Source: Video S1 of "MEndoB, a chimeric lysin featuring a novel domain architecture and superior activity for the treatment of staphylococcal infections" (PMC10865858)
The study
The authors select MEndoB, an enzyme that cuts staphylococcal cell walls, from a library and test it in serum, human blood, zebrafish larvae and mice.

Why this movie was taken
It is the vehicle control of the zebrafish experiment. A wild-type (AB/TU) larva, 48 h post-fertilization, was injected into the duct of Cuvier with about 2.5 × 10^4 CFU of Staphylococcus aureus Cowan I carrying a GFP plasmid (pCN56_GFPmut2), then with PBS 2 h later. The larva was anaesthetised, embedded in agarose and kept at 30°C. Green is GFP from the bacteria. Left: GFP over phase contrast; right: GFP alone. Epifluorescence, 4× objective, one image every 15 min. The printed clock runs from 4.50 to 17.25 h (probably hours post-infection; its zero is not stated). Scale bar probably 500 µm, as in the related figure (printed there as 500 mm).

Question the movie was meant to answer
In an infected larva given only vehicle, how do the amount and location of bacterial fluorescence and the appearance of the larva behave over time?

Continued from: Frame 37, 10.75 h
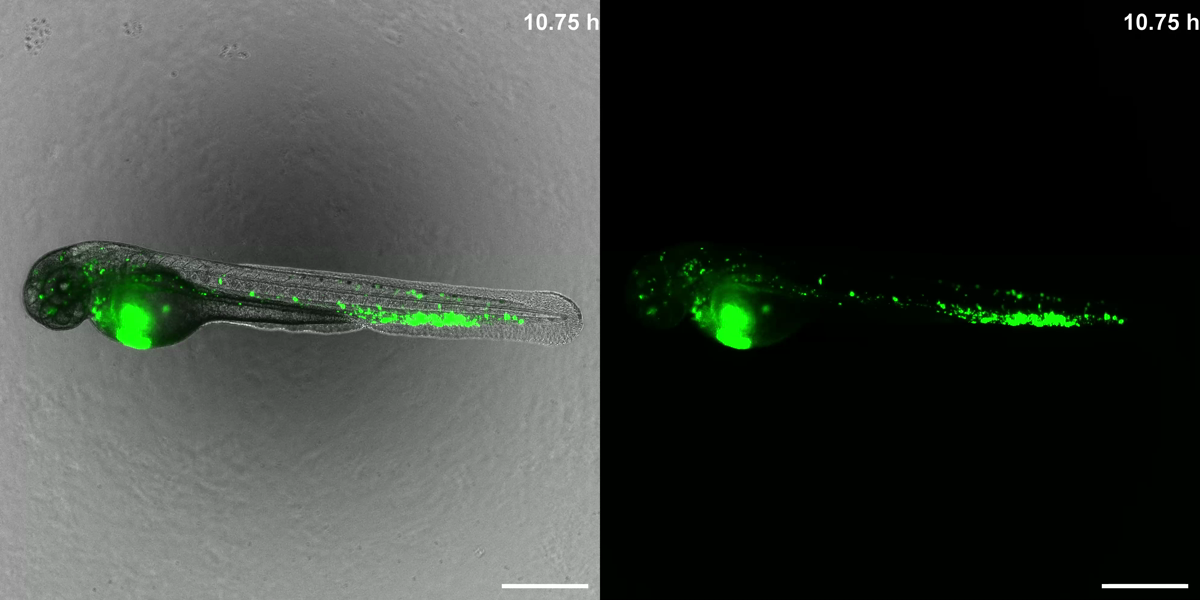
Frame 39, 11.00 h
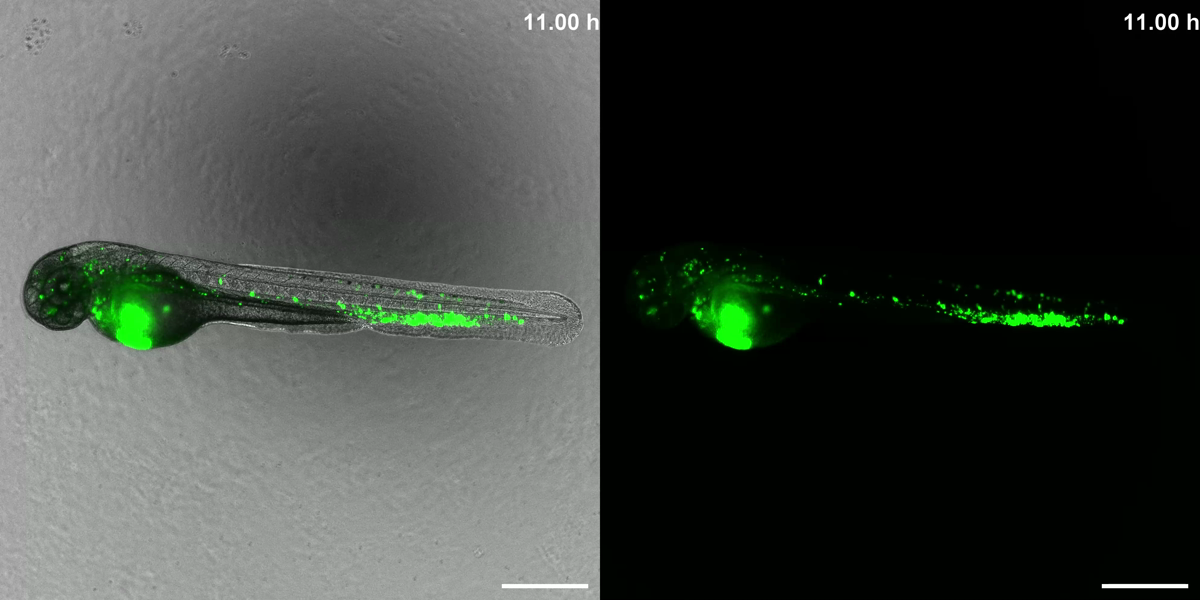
The bacteria keep increasing in place. Over the anterior yolk their two lobes are now almost one mass, with a fuller waist and a broader dorsal lobe; the bright area grows by about 8% in these 15 minutes, in step with the preceding hours. The surrounding haze is slightly stronger and still does not show spread.

The trunk foci, including the pair just behind the yolk, the isolated focus over the rear yolk and the foci between head and yolk all hold their positions, so there is no clear movement of infected cells or new seeding. Yet trunk foci together cover nearly a fifth more area, and foci in the head and near the heart also enlarge slightly. Enlargement without movement fits multiplication in stationary cells or on vessel lining. The tail band, already dense and saturated, gains only about 3%.

The larva's muscle segments and yolk outline remain intact. The tail just ahead of the tail fin is a little narrower than at 7.50 h because the fin-fold edge has drawn in, though changing focus and illumination make the cause uncertain.

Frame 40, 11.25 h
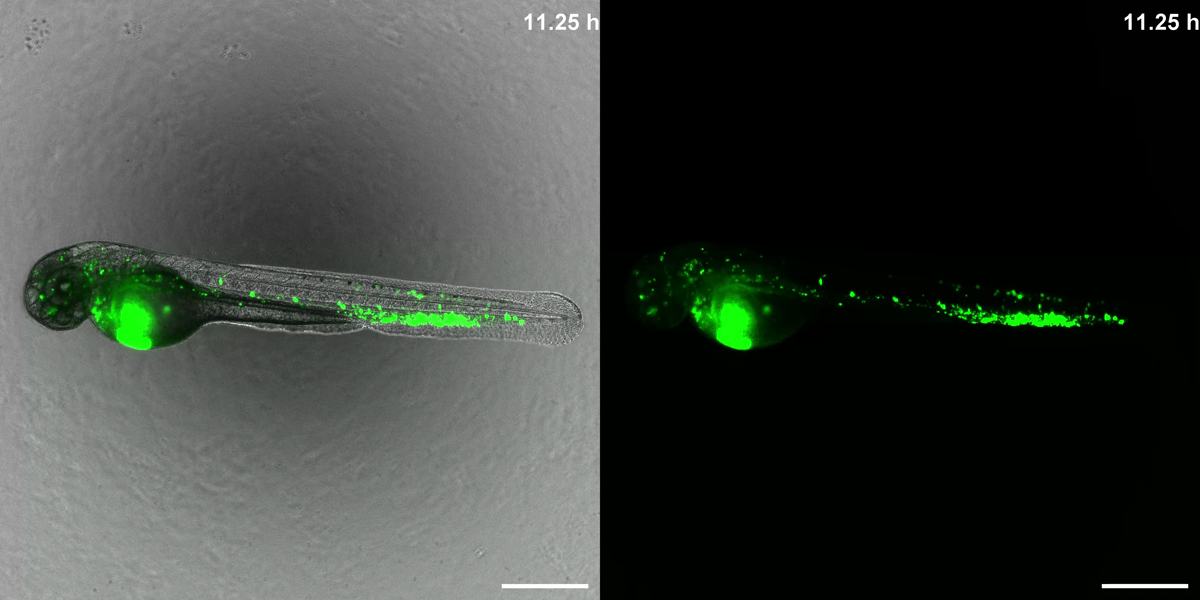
The bacteria add another small gain over these 15 minutes. The anterior yolk deposit keeps its place while its bright area grows by about 5%, with the dorsal lobe extending slightly toward the tail. The step continues a rise seen at every time point since 8.00 h, so it is better read as growth than as frame-to-frame variation; the saturated core hides part of it.

Elsewhere, the foci along the trunk vessels, including the pair just behind the yolk, keep their positions but together cover about 12% more area, partly as faint neighbours become bright enough to detect. Foci that stayed put through 11.00 h do so again, so these bacteria are probably in resting phagocytes or attached to vessel lining rather than in crawling cells. The head foci gain slightly and the dense tail band only about 2%, and no site shows clearance, so killing is not outpacing growth. The larva's muscle segments and yolk outline remain intact; the darker surroundings reflect another illumination shift.

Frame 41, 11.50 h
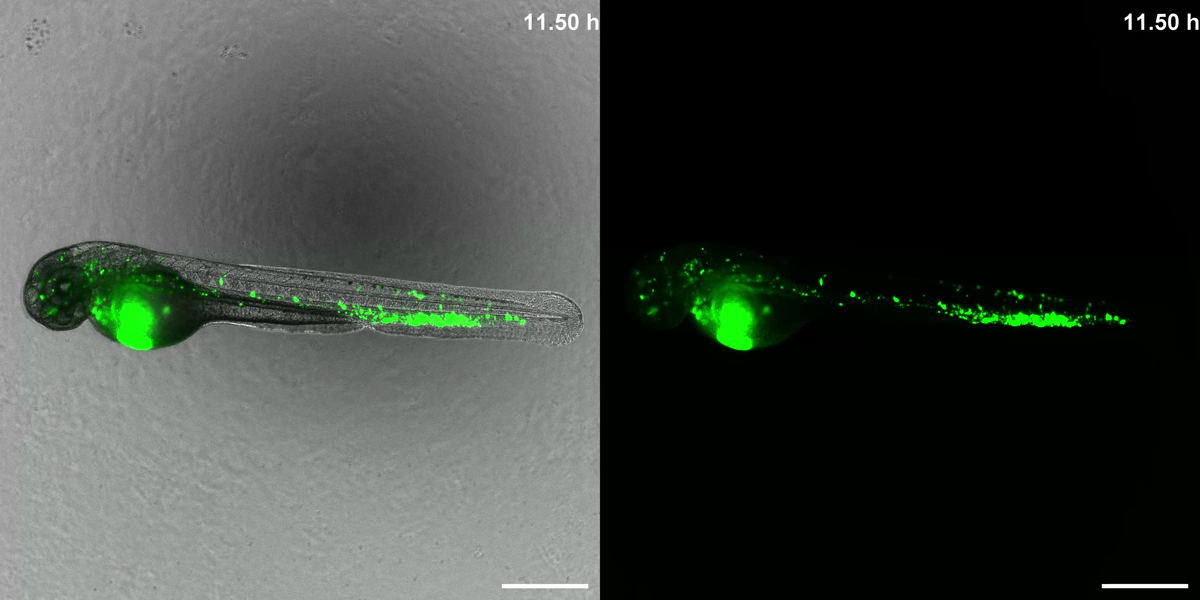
The bacteria stay lodged at the same sites and still increase. The joined deposit over the anterior yolk enlarges its bright area by about 8% over these 15 minutes, including along its dorsal lobe, so the slight extension at 11.25 h continues. Its saturated core hides further multiplication.

The trunk foci, including the pair just behind the yolk, and the isolated focus over the rear yolk have now held their places since at least 10.75 h, while the trunk foci together gain about 5% in area. A crawling phagocyte would normally cover a detectable distance in that time, so these bacteria are more likely multiplying in stationary host cells or on vessel lining, though no host label can show which. The tail band and head foci gain only 2 to 3%, and the rear tail foci differ at most slightly in spacing, too little to establish cell movement. The larva's muscle segments and yolk outline remain intact, so the rising bacterial load has not yet produced clear tissue damage.

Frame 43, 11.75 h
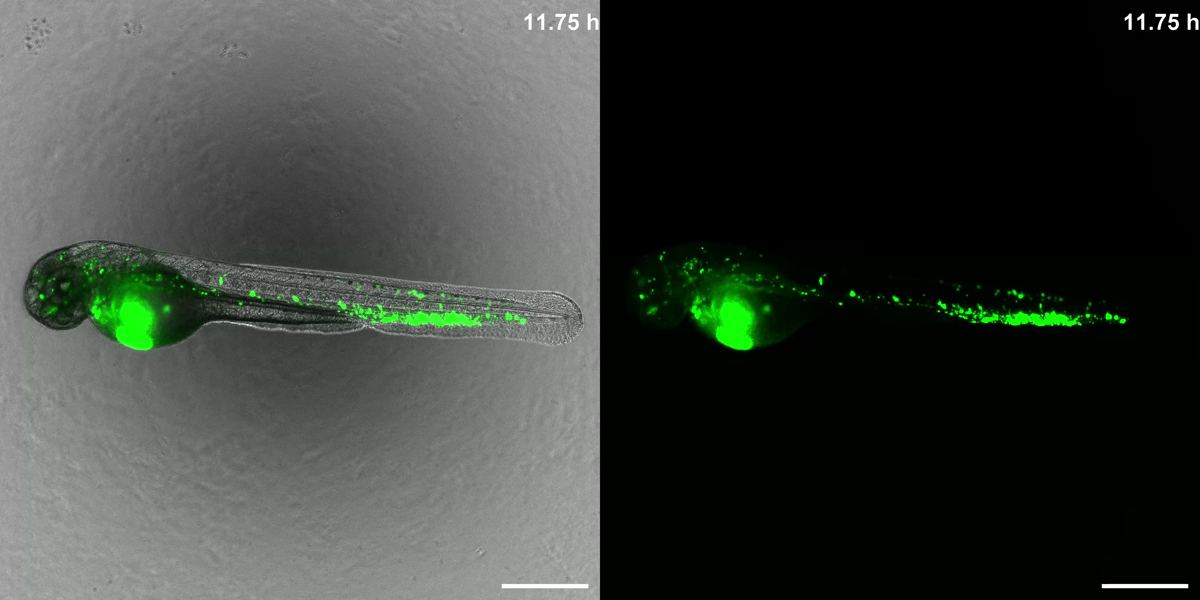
The bacteria keep increasing without spreading to new regions. Over these 15 minutes trunk foci together cover nearly a fifth more area and those in the head and near the heart about an eighth more, as small foci brighten in place and faint neighbours become detectable. The anterior yolk deposit gains about 4%, mainly along its dorsal lobe, with more growth possibly hidden in its saturated core.

The trunk foci, including the pair just behind the yolk, keep their positions, as does the isolated focus over the rear yolk. This adds another interval to the case for stationary host cells or attachment to vessel lining, with the bacteria multiplying where they sit. The front of the tail band keeps the same arrangement of separate foci and the band gains less than 2%, so no new merging or dispersal is evident there. The larva's muscle segments and yolk outline remain intact; the darker surroundings come from the illumination.

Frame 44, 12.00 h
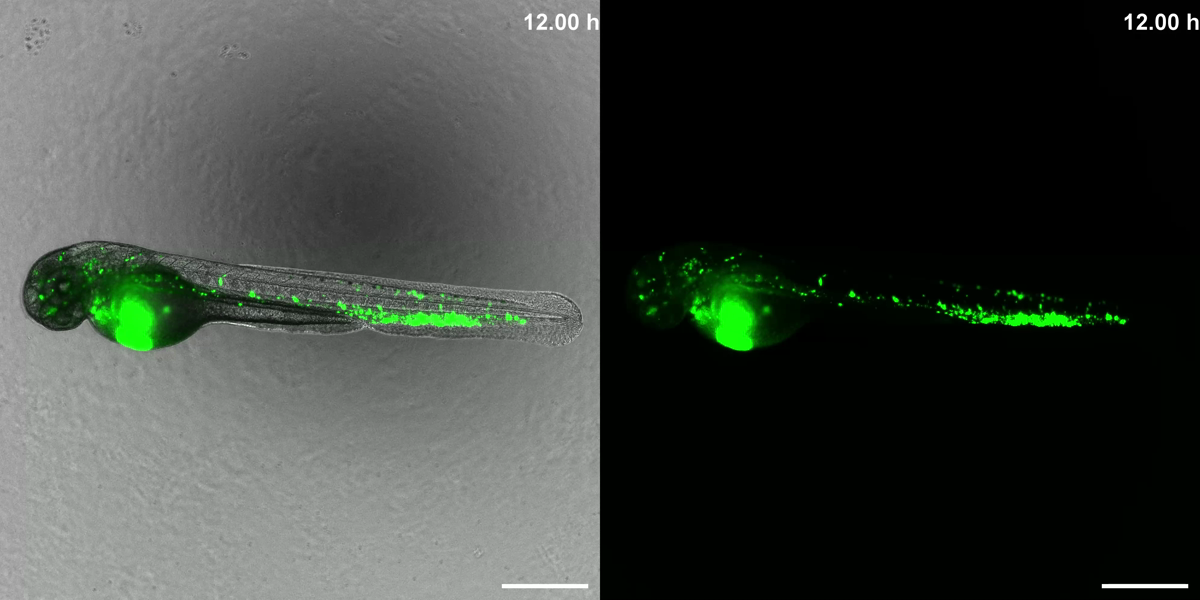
The bacteria make a further gain over these 15 minutes, still almost entirely in place. Trunk foci together cover about a tenth more area, and the head foci and the anterior yolk deposit gain about 7% and 4%. Over the 75 minutes since 10.75 h such small steps have nearly doubled the bright area along the trunk, so host killing is clearly not keeping pace there.

Just behind the head, above the yolk, a focus has gained a bright neighbour a few tens of micrometres to its rear. An infected phagocyte arriving there, or part of its load leaving the older focus, could do this, but so could a change of focus, and earlier single brightenings have reversed. The trunk foci and the front of the tail band keep their arrangement, which still favours bacteria in stationary cells or on vessel lining. The larva's muscle segments and yolk outline remain intact.

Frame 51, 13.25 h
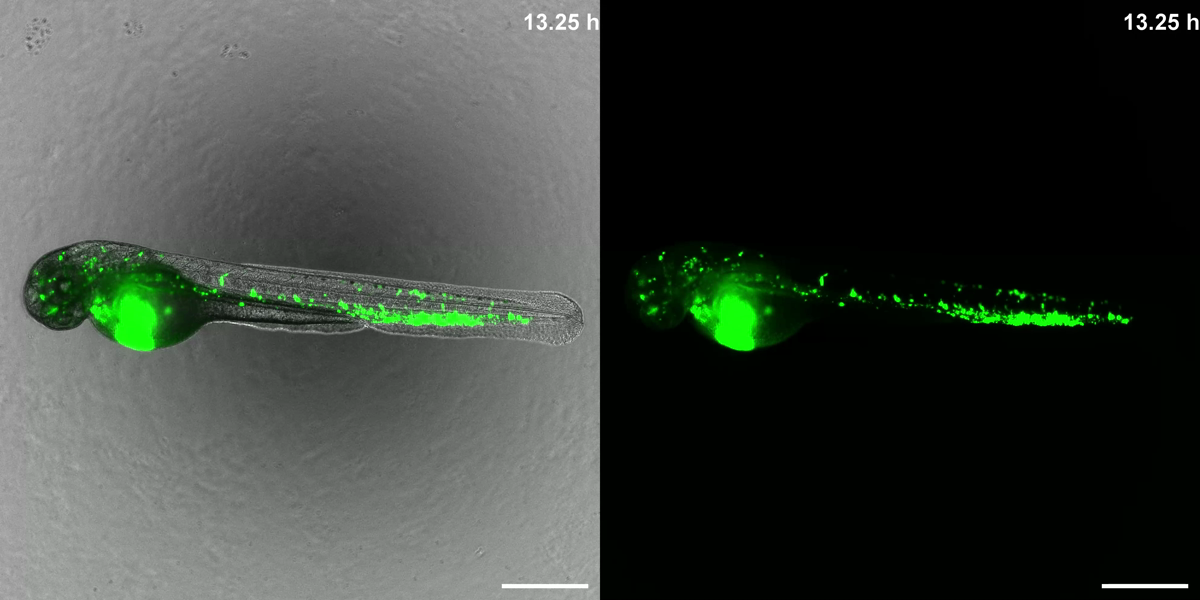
The bacteria continue to outgrow the host's defences over these 75 minutes. Trunk foci cover about 60% more area and those in the head and near the heart about 40% more, almost entirely by enlarging where they sit, while the denser yolk deposit and tail band gain about 15%. Over the anterior yolk, the two lobes now form one broad mass whose dorsal part is wider. Saturation and scatter there prevent any estimate of the growth rate.

Growth inside stationary host cells or on vessel lining fits this better than the arrival of infected cells; in other work, S. aureus divides in the few macrophages that fail to kill it and then escapes (PMC9867732). The more dorsal focus of the pair behind the yolk enlarges until it nearly meets a small neighbour that has lain beside it for hours, making one bent streak. Two growing deposits along a small vessel would do this, though vessels are unlabelled. Some movement persists: the extra focus behind the head seen at 12.00 h is gone by 12.25 h, as a focus farther back brightens. The larva's muscle segments and yolk outline remain intact.

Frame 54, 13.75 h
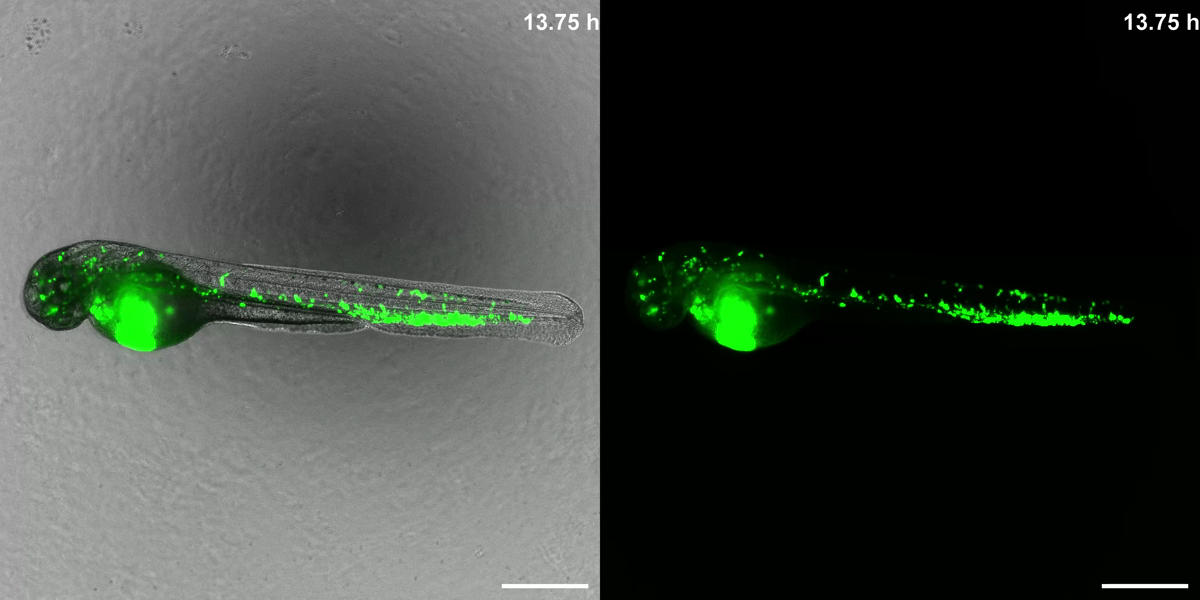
The bacteria keep gaining over these 30 minutes, most clearly along the trunk, where foci cover about 17% more area, and in the head and near the heart, with about 10% more. The anterior yolk deposit and the tail band change by only about 3%, but both are largely saturated, so multiplication there could be hidden. No site shows visible clearance.

The dorsal focus just behind the yolk and its smaller neighbour become one continuous bent streak in the same place. A crawling phagocyte would normally move or change outline more in this time, so bacteria filling a stretch of small vessel or held in a stationary host cell seem likelier, though neither is labelled. The other trunk foci, those over the tail muscle and the front of the tail band keep their arrangement, so no new seeding or dispersal is evident.

The larva stays straight, with clear muscle segments and a smooth yolk outline. Its tail remains slightly narrowed just ahead of the tail fin, but whether that reflects tissue damage is not established.

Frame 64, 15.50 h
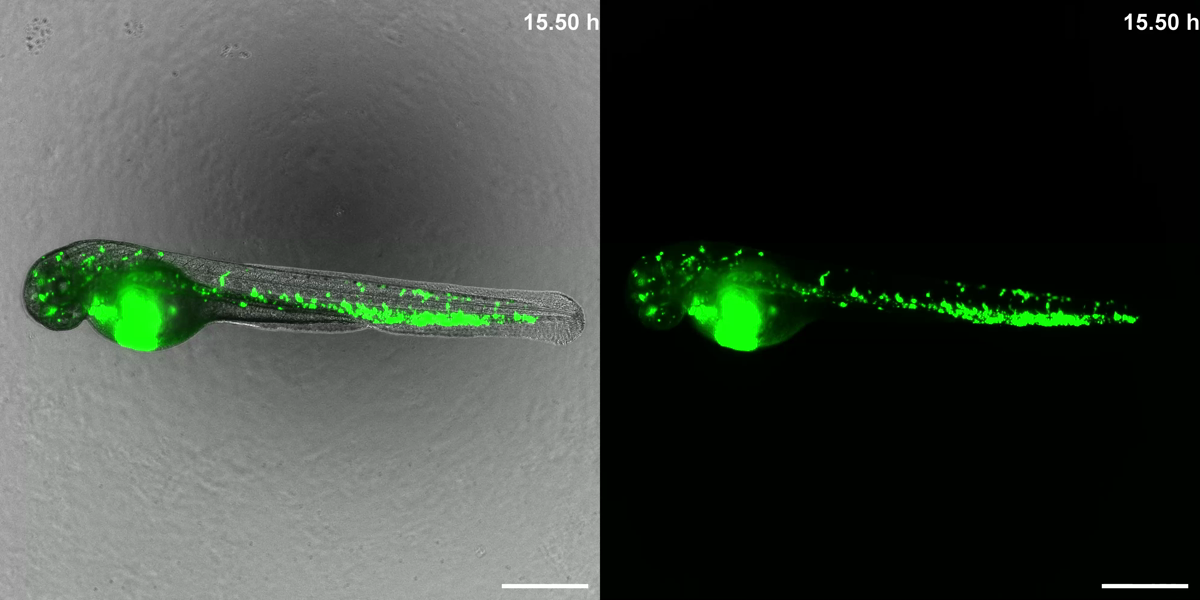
The bacteria continue to gain on the host, almost entirely where they were already lodged. Over these 105 minutes the trunk foci cover about half again as much area and those in the head about 40% more. Just ahead of the yolk, in the heart region, separate foci merge into one compact mass. The anterior yolk deposit becomes fuller, mainly in front and along its dorsal edge, and foci at the front of the caudal vein band join more closely. Enlargement in place fits multiplication in stationary host cells or on vessel lining better than new seeding, although rising GFP per bacterium could contribute.

The rearmost tail foci lie about 25 µm nearer the tail tip, but the tail tissue around them shifts rearward with them while the region of the anus hardly moves. The tail axis is lengthening, so this is not bacterial extension along the vessel. The lengthening axis presses into the tail fin, which becomes more finely creased; similar creases form in the study's larva given the enzyme, which has little GFP, so growth against agarose is a likelier cause than infection. The body stays straight with clear muscle segments.

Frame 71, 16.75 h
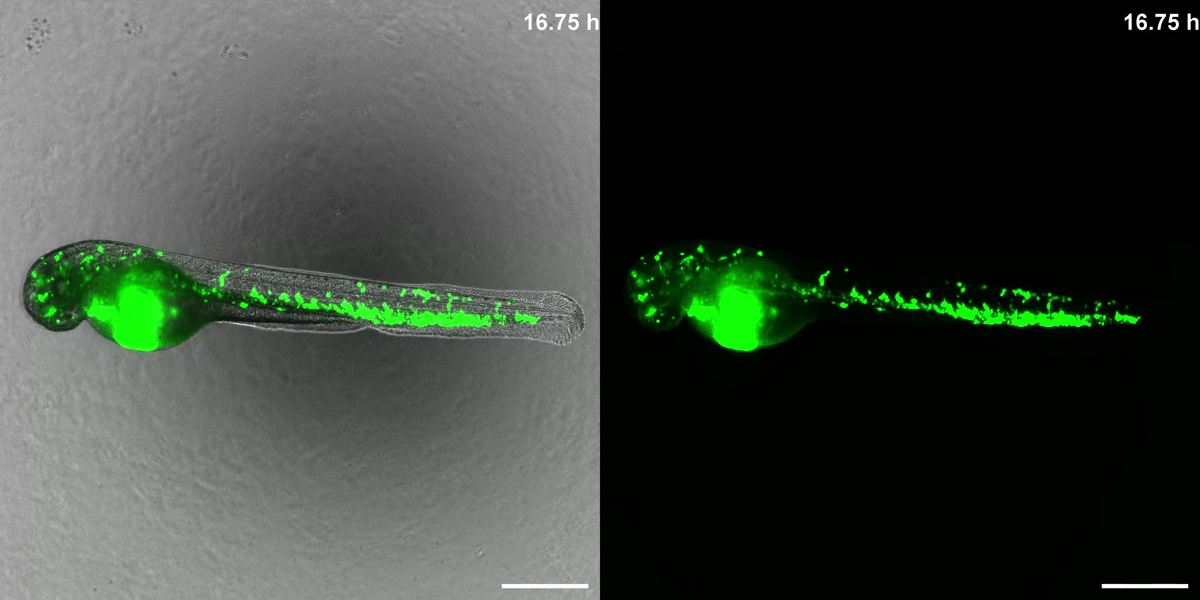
The bacteria still increase in place, and the host shows no visible clearance. Over these 75 minutes the trunk foci cover over 40% more area and begin to join into a band reaching forward from the tail. The head foci and the mass in the heart region enlarge, and the anterior yolk deposit fills out along its dorsal and front edges until it almost touches that mass. Stronger haze in the yolk may be scattered light. Trunk foci hold their positions, so there is no sign of new seeding.

In the tail, one of the dorsoventral streaks above the caudal vein band, present for hours, extends to the foci over the dorsal muscle and joins them. Its course suggests bacteria multiplying along an intersegmental vessel, but vessels are unlabelled. The rearmost foci keep their place relative to the tail tissue.

The fin fold remains narrowed just ahead of the tail fin, as it has for several hours, and its dorsal edge over the mid-tail now begins to lift. This could be tissue deteriorating, but mounting or a change of focus could mimic it. The muscle segments remain clear and the body straight.

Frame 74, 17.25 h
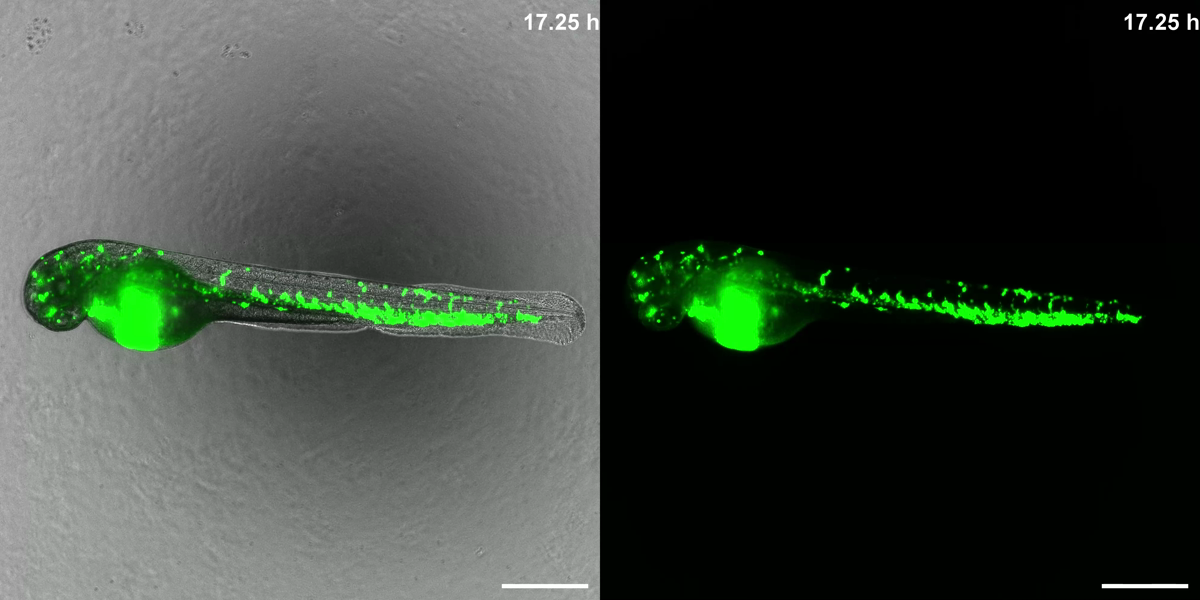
The bacteria end the movie still gaining in place, with no visible sign that the host is clearing them. Over these 30 minutes the trunk foci cover about 12% more area and close more of the gaps between tail and yolk, while the head foci gain about 6%. The dorsoventral chain above the tail band stays put and looks more continuous, supporting bacteria multiplying along an intersegmental vessel, although the vessels remain unlabelled. The mass in the heart region now abuts the yolk deposit. That deposit and the dense tail band change by only a few percent, but their saturated GFP could hide further growth.

The host's fin fold is changing more visibly. Its narrowing ahead of the tail fin persists, and by 17.25 h the dorsal edge over the mid-tail rises in a clearer step. The fold may be buckling or shrinking as its tissue deteriorates, though mounting in agarose or a focus change could contribute. The body stays straight with visible muscle segments, so this movie shows an uncontained infection but does not establish the larva's death.

